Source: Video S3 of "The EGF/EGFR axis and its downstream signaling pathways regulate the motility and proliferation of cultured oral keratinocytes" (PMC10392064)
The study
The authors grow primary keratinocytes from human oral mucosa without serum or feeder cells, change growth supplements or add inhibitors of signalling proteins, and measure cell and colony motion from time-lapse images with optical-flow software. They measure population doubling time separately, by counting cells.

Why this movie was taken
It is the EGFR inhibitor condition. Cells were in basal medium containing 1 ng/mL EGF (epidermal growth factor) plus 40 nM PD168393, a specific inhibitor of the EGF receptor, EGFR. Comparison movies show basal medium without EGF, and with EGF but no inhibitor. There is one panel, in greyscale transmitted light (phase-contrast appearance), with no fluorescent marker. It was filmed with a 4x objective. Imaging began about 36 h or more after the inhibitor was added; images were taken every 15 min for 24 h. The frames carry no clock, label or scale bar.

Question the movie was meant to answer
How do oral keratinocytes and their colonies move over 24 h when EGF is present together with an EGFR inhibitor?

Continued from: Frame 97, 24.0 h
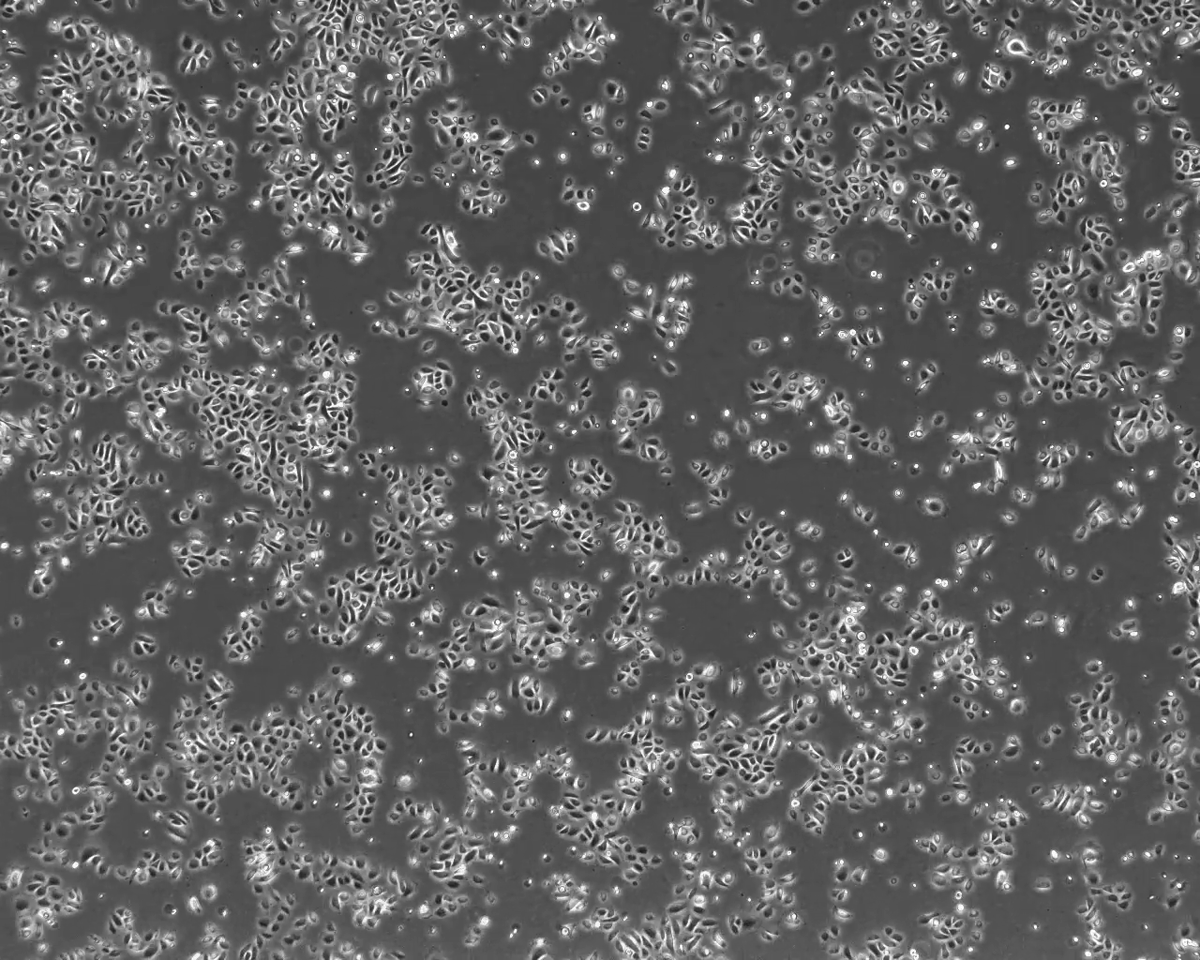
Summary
Oral keratinocytes with EGFR inhibited kept crawling and exchanging neighbours for all 24 h, and they sped up. At first a typical cell moved about a tenth of a cell spacing per 15 min; by about 12 h this had risen a little over twofold, and it stayed roughly twofold. Two neighbouring colonies fused within 3 h, narrowed, parted by 9 h, rejoined by 10.2 h and became a broad sheet by 15 h. That colony later opened internal gaps (17 h), lost part of a lobe to a neighbouring island (21 h) and was loosely linked to it again from about 22 h. Other islands merged, stretched, split and swapped groups throughout.

Cell cover rose from about 35 to 56% of the field while spacing between cells hardly changed, so cell number rose about 1.5-fold, most simply by division. Assemblies of touching or nearly touching cells grew: the largest held about 5% of the covered area at 0 h and 39% at 24 h. Fast fusions must come from movement. Integrin-based crawling probably supplied it, with reversible cadherin adhesion (adherens junctions and desmosomes) and actomyosin tension deciding which contacts held. None of these molecules was visualised.

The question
With EGF and the inhibitor present, colonies moved mainly by local shuffling, changing shape, and merging and splitting; many larger ones stayed near where they began. In the first 3 h, cells moved about 40% as far per 15 min as in the companion movie with EGF alone, and about as far as without EGF. The inhibitor thus appears to remove most EGF-driven motion at first. The difference then shrank: movement here rose above the no-EGF level from about 7 h and passed the EGF field after about 20 h, as that field crowded and slowed.

The answer is limited by one field per condition, unequal density and the lack of a scale bar. The movie cannot show how completely EGFR was blocked, or whether the block faded.

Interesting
1. Cells sped up about twofold under a covalent inhibitor, in all parts of the field. New receptor or loss of drug could restore signalling; rising density is an alternative, since such cultures sped up slightly at about 30% confluence without inhibitor (PMC8128884). I am confident of the speed-up, not of its cause. Phospho-EGFR and phospho-ERK blots at 36, 48 and 60 h, with re-dosing and matched density, would test this.

2. Elongated cells moved broadside in nearly half of their steps with EGF, but here in only a quarter before 12 h and 38% after (one third expected by chance). EGFR activity may favour a broad leading edge across the cell's long axis. Confidence is low to moderate, because slow steps are harder to orient. Higher-magnification tracking with an actin reporter would help.

3. Separated groups often rejoin within about an hour (9 to 10.2 h; 21 to 22 h). EGFR inhibition strengthened adhesion in squamous carcinoma cells (cited in PMC10070108), yet contacts here stayed reversible. Rejoining could reflect chance meetings at short range, or attraction through secreted or substrate cues. The rejoining is clear; attraction is speculative. Comparing approach rates with random-motion simulations, then repeating under medium flow, would help.

